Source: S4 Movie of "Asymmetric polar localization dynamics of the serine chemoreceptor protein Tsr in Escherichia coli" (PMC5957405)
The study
The authors use single-molecule and ensemble fluorescence imaging, with photobleaching and recovery, in living E. coli to study how the membrane chemoreceptor Tsr comes to be located at the cell poles.

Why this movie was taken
It is one of several example movies used to follow Tsr under continuous illumination and to build localization (spt-PALM style) maps. The cells are K-12 strain BW36931, with a single chromosomal copy of a tsr-venus fusion expressed at a low level, attached to polyethyleneimine-coated glass. The single grey channel is Venus fluorescence (488 nm excitation, near-TIR), so brightness reports Tsr-Venus; it also falls with photobleaching. The authors call the brighter pole in a time-integrated image the old pole and the dimmer one the young pole. One small field, 51 by 33 pixels, 300 frames. Related movies are at 30 frames per second; the rate for this one is not stated, nor is the scale, and no clock or labels are printed.

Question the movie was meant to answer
Where in the cell is Tsr-Venus found over time, and does it move or stay in place in different regions?

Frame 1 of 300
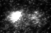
Tsr is the serine receptor of *E. coli*, a protein anchored in the inner membrane. From other work, Tsr homodimers associate as trimers and, with CheW and the kinase CheA, pack into large arrays, mostly at the poles. Serine binding lowers CheA activity, so less CheY is phosphorylated and the flagellar motors tumble the cell less often. New receptors are thought to enter the membrane along the cell body, diffuse, and be captured by polar arrays. An old pole has had longer to collect them, so it usually holds more. Continuous excitation will bleach Venus, thinning the signal so that single receptors or small groups may be followed as mobile or held in place.

At the start, this cell is strongly asymmetric: Tsr-Venus is concentrated in one large patch at one end, probably the old-pole array, although the authors' criterion needs the time-integrated image. The patch is saturated, so its receptor number and internal arrangement cannot be read. Much weaker, grainy signal extends along the body, with a few brighter spots in the opposite half. These could be small receptor clusters or single Tsr molecules, but some are probably noise, and one frame cannot show whether any of them move. The opposite pole has no comparable array.

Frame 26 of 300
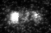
Tsr behaves differently in two regions of the cell. At the bright pole it stays put: the large patch keeps its place throughout, as expected if its receptors are locked into an array. In other work, tagged receptors of the related type Tar showed little exchange at such clusters (PMC3203854). Its saturated area swings from frame to frame, but its average signal is the same at frames 19 to 26 as at 1 to 8, so no bleaching of the array is visible yet, although saturation could hide some. A short extension on its midcell side, bright up to frame 22, fades and is missing at frame 26. Those receptors may have bleached or moved, and one frame cannot settle which.

In the opposite half, Tsr-Venus recurs in the same zone, roughly three-quarters of the way along the cell, so the signal there is more than the noise I allowed for earlier. Within that zone it changes between compact, elongated and rounded forms without steady travel toward either pole. This probably reflects a few receptors or small clusters diffusing locally in the membrane, perhaps loosely confined, although Venus blinking and low photon counts could give similar changes. No molecule can be followed joining the polar array.

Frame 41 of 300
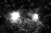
Tsr-Venus near the opposite, probably younger, pole resolves into a compact focus. At frame 29 the signal there is spread out with no dominant spot. From frame 31 a focus recurs in nearly the same place, about four-fifths of the way along the cell, and it is brightest at frames 39 to 41. This weakens my reading of that zone as mainly loose local diffusion; a small cluster held near the pole now fits better.

Bleaching alone cannot brighten a focus. Mobile receptors may have joined the cluster, Venus molecules may have recovered from dark states, or the cluster may have shifted within the near-TIR field. No incoming molecule can be tracked, so capture remains a guess, and so few frames cannot exclude a fluctuation.

The large polar array stays in place but dims by about a tenth over frames 29 to 32 and does not recover by 41. The body and the opposite half are also dimmer on average than before, so Venus bleaching or a small change in excitation or cell height could be responsible; a loss of receptors from the array alone is not shown. Between the poles, faint Tsr-Venus keeps changing pattern, which is compatible with fast-diffusing receptors blurred within each exposure.

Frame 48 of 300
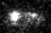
The small Tsr-Venus cluster in the opposite half probably has few emitting Venus molecules, because its signal collapses and returns almost at once. It is compact at frames 41 and 42, dim and spread out at frame 43 alone, partly back at 44 and 45, and bright again in almost the same place at 46 and 47. The total signal of that half also falls at 43 and recovers at 44, so receptors merely spreading within the zone would not explain it. Permanent bleaching cannot explain the recovery either. Venus blinking in a held cluster fits, as does a receptor moving briefly out of the near-TIR field. The brightening to frame 41 that I noted earlier therefore now looks like part of this fluctuation, not evidence of receptors accumulating.

At frame 48 the focus is smaller and slightly nearer midcell, a shift too small to call directed movement. Weak signal beyond it suggests that the cluster sits short of the cell tip. Fainter Tsr-Venus also recurs on its midcell side from 42 to 48, perhaps a second small group.

The large polar array remains in place without a clear loss, as expected if many receptors there average out individual fluctuations, although saturation would also hide them.

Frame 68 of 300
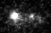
The smaller Tsr-Venus cluster now sits in the side membrane, not at the far pole. It was about four-fifths of the way along the cell at 41 and remains near there from 48 to 55. It appears nearer midcell at 58, with a fainter spot near its former place, and then stays about seven-tenths of the way along through 68, more than half a cell width from the tip. Weak signal recurs beyond it toward the cell end. Slow, confined diffusion of a small cluster would fit. So would two neighbouring groups, with the outer one bleaching or going dark and the inner one left to dominate; the paired spots at 58 keep that possible. The focus also dims at 54 to 58 and is brighter again at 62, which bleaching alone cannot do.

The large polar array holds its position while its saturated core shrinks and rounds, most simply because Venus is bleaching without full replacement by fresh receptors. Dispersed signal along the body fluctuates without a clear further loss. No receptor can be followed between the two sites.

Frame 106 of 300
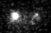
Tsr-Venus in the opposite half comes to occupy two sites instead of one. An inner group recurs close to where it was at 68, in the side membrane, in most frames to about 95, although it drops out briefly, as in the broad patch at 74. From about frame 80 a second group appears close to the far pole: there are separate spots at 81, signal is diffuse at 87, and both groups are clear at 93 and 100. This supports my frame 68 reading of a cluster held in the side membrane and adds a second place where receptors are briefly held. By 106 the signal is a slanted streak with a weaker patch across the cell's width, and neither site dominates.

The streak could be receptors diffusing within an exposure, or neighbouring emitters blurred together. The two sites could exchange receptors or hold separate ones that blink in turn; no path between them can be traced.

The polar array keeps its place. It dims by about a tenth around frames 67 to 72, as does the body beside it, and then holds steady to 106, so most of its receptors probably remain confined there. No receptor is seen joining or leaving it.

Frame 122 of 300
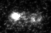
Tsr-Venus in the opposite half still looks like a mixture: one group confined on the midcell side, and others that come and go nearer the far end. The inner group recurs within a small zone from frame 108 to 122, compact at 111, 114 and 117, at about its former distance along the cell but at a different level across its width. Slow, confined diffusion of a small cluster fits, although different receptors could successively occupy the same zone.

The outer signal is distinct at 109 and 112, faint at 114, bright again at 116, faint at 117, and back by 119 and 122 at a different level across the cell's width. Permanent bleaching alone cannot explain these returns; receptor movement, exchange with mobile receptors or Venus blinking could.

The polar array stays in place, with no net loss of signal. Faint signal on its midcell side at 122 may be mobile receptors, but none is seen entering or leaving.

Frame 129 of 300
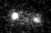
The sparse Tsr-Venus in the opposite half changes its main site within a few frames. The inner and outer groups of frame 122 are still distinct at 123, but give way to weak, spread signal at 124 and 125. A spot is back near the inner site at 126, and by 127 no focus marks it. A focus then appears farther out at 128 and is brighter and rounder at 129, lying between the two former sites with a lobe toward the far end. The confinement on the midcell side that I described at 122 has therefore ended, or its receptors have gone dark.

Moving receptors spread their photons over an exposure, so a brief slowing or meeting of receptors could produce the new focus. Venus molecules leaving dark states, or receptors entering the near-TIR field, could do so too. Two frames cannot show stable cluster assembly.

The polar array keeps its place. It is slightly dimmer on average than over 107 to 122, but its size fluctuates between frames, so a stepwise loss is not shown.

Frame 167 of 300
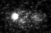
Tsr-Venus in the opposite half stays mainly in one zone while its brightness fluctuates, so the focus at 129 marked a site that remains occupied for more than 30 frames. It is compact at 132 to 135, weak at single frames such as 138 and 143, bright again at 145 and from 155 to 159, and elongated at 154. Through 163 its peak seldom leaves a small zone a little over four-fifths of the way along the cell; by 167 it is diffuse. A small cluster held near the younger pole fits, with blinking or brief exit from the near-TIR field lowering its signal. Bleaching alone cannot explain the recoveries.

The membrane on the midcell side of the array also gains Tsr-Venus. The array's edge bulges toward midcell at 147 to 149, and from 150 to 162 the body beside it is about a sixth brighter than at 130 to 147, although the array does not brighten. Receptors released from the array would do this, as would Venus leaving dark states along the body or a slight tilt of the cell. No molecule can be followed out.

The array stays in place and dims by about a tenth after 162. The body and the opposite half dim with it, so bleaching or a shared change in excitation or height is as likely as receptor loss.

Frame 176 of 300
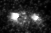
Several Venus molecules in the opposite half probably emit together, and from nearly one spot, at frame 176. Tsr-Venus there is a moderate patch at 169, a slanted streak at 170 and 171 that is brightest toward the far end, weakest at 172, and uneven from 173 to 175, but always in about the same place. The focus then becomes compact and close to saturation within one frame, while the total signal of that half hardly rises. If this movie also runs at about 30 frames per second, that leaves little time for receptors to arrive from across the cell. Nearby receptors slowing or meeting therefore fit better than cluster growth by capture; Venus leaving dark states could contribute, and one frame cannot show whether the focus lasts.

The polar array stays in place. Small spots between the two sites change pattern from frame to frame, as mobile receptors or noise would, and none can be followed into either.

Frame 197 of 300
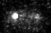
The Tsr-Venus focus of frame 176 dims but is not lost. By 179 only a smaller, dimmer spot remains, yet the focus is bright again in the same place at 181 and from 185 to 189, nearly as bright as at 176. Receptors are therefore probably held at this outer site, in a small cluster or by slow diffusion, while blinking or small movements change how many are seen. The brightening at 176 was one peak of this fluctuation, not cluster growth.

A second, inner group lies nearer midcell and at a different level across the cell's width, as at 180. It is a short streak at 190 and a separate spot at 193, as a receptor moving during an exposure would give, though blurred neighbouring emitters could too. That at least two groups are present fits my guess that several Venus molecules were emitting together at 176.

By 197 both groups are reduced to weak, spread signal. The polar array stays in place with no lasting change on average. Faint signal on its midcell side recurs without visible capture or release.

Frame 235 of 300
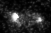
Tsr-Venus in the opposite half ends this interval closer to the far pole. Both groups are still present at 199, and the inner one dominates at 203. From 207 to 216 the outer group dominates, compact and bright in about its former place along the cell, so this first change is a switch between sites, not travel. After 217 the peak itself lies farther out: it is a short streak at 222, and strongest near the far end and closer to one side of the cell at 229 and 235, about nine-tenths of the way along. A confined group slowly diffusing in the membrane could do this, as could different receptors lighting up in turn. Slight pivoting of the cell could contribute, although the polar array moves much less. Repeated signal in nearly the same place from about 225 fits brief holding in the cap of the younger pole.

The array stays at its pole with no clear net loss. At 235 its core is elongated, and a faint tail extends along the body, perhaps mobile receptors beside the array, but no release is visible.

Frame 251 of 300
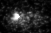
Tsr-Venus near the far end of the cell behaves as a small confined group that loses and regains its signal, then disperses or goes dark. The focus of frame 235 is nearly gone at 238 but back in almost the same place at 240, so permanent bleaching cannot explain that first loss; blinking, brief movement or a change in height within the near-TIR field could. It is a weak, broad patch at 243, moderately compact and slightly nearer midcell at 246, and spread with a separate small spot at 248. The shift toward the far end that I noted at 235 has therefore not continued, and slow confined diffusion fits better than directed movement.

By 251 no focus remains there, while weak spots and short streaks are more evident between the two sites. These could be mobile receptors, but nothing links them to the lost focus, and noise contributes. The polar array keeps its place with a fluctuating outline, and no capture or release is visible.

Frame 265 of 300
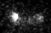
Tsr-Venus still occupies the zone near the far end of the cell, so the loss at 251 was not permanent bleaching of that whole group. Signal is back there by 253, as an uneven patch, then forms a slanted streak at 256, a weak spot slightly nearer midcell at 258, and a streak with the opposite slant at 260. It is spread through the opposite half at 263 and gathers into a patch with a brighter part at 265. A few receptors diffusing within a confined zone and smearing during each exposure would fit the changing streaks; neighbouring Venus molecules blinking in turn could look the same. None of these forms is as compact or bright as the focus of 176, so stable clustering is not supported.

The polar array keeps its place with no clear net loss. Small spots on its midcell side at 256 and 258 may be mobile receptors, but none can be followed into or out of it.

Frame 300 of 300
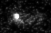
Tsr-Venus finishes the movie with the same basic division: a polar array that persists, and a sparse population that keeps losing and regaining signal near the far pole. The array holds its signal to about 280 and then dims by nearly a fifth, and its saturated core is much smaller at 300. Bleaching without full replacement would do this, but the body and the opposite half dim over the same frames, so a shared change in excitation or height may contribute, and receptor loss cannot be read from it. Beside the core, across the cell's width, Tsr-Venus is diffuse at 288, a distinct lobe at 294 and a weak tail toward midcell at 300. Receptors briefly held next to the array could do this, as could blinking within a neighbouring small cluster; no capture or release can be traced.

In the opposite half, signal disperses at 271, forms a focus near the far end at 272 to 274, recurs there at 277, weakens by 283, and is uneven with a brighter spot at 288. By 300 only faint spots and streaks remain. Local holding at the younger pole with blinking or repeated slowing still fits. Earlier recoveries mean this final loss cannot be called permanent bleaching, and stable assembly of a second polar array is not shown.

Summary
Tsr is a serine receptor in the *E. coli* inner membrane. From other work, it controls the kinase CheA and packs with CheA and CheW into large arrays, mostly at the poles (PMC6606802). New receptors are thought to enter along the cell body, diffuse and be captured (PMC2691949).

Here one pole, probably the old one, holds a large Tsr-Venus array in all 300 frames. Its signal about halves, with the clearest falls near frames 29, 67, 162 and 281 and steadier stretches between. Bleaching without full replacement is the simplest explanation for the overall loss; the rest of the cell often dims at the same times, so shared changes in excitation or height may add to it.

Sparse Tsr-Venus in the opposite half stays in a few zones for tens of frames each, with fluctuating brightness: about four-fifths of the way along the cell around 31–45, seven-tenths at about 58–125 (with a second site near the far pole at about 80–103), a little over four-fifths at about 128–217, and near the far pole from about 220. It is faint by 300. Reversible losses at 43 and 236–239 cannot be permanent bleaching alone. At 150–162 the body beside the array brightens by about a sixth although the array does not. No single receptor is seen captured or released.

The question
The movie answers it partly. Tsr-Venus is mainly at one pole and stays there (frames 1, 68, 129, 235, 300), although saturation hides any movement within the array. A smaller amount recurs in the opposite half, where its main focus is held for a time and then shifts (68, 129, 235). Its pattern there persists for up to about ten frames, while the pattern along the body is mostly new in each frame. That fits slower or held receptors near the younger pole and faster ones along the body, but blinking among neighbouring receptors could mimic both holding and shifts. The body signal is well above background, yet no receptor can be followed to a pole, so the movie does not show how Tsr gets there. Without a frame rate or scale, speeds cannot be given.

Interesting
1. Tsr-Venus in the opposite half repeatedly dims and returns at nearly the same place (42–44, 176–189, 235–240), and that half as a whole usually dims with the focus. This favours blinking or brief exit from the near-TIR field over simple spreading within the zone. Confidence is moderate, because blurred light from the focus itself inflates the link. Fixed cells would measure blinking; cells lacking CheA and CheW would test whether array partners are needed for holding.

2. The array dims unevenly, with falls near 29, 67, 162 and 281. Loss of receptors in groups is possible. Confidence is low: saturation hides the core, and the body dims at about the same times. Unsaturated imaging with a fixed reference bead, and bleaching of the pole alone followed by recovery, would separate bleaching, focus and exchange.

3. Tsr-Venus extends from the midcell side of the array at 1–22 and again at 147–149, just before the body brightens at 150–162. Receptors held at the array's edge and then released could do this. I am fairly sure of the brightening, but unsure of its cause, since dark-state recovery or a tilt of the cell could mimic it. Photoactivating a few Tsr molecules in the array and tracking them, with a membrane marker, would test for release and capture.

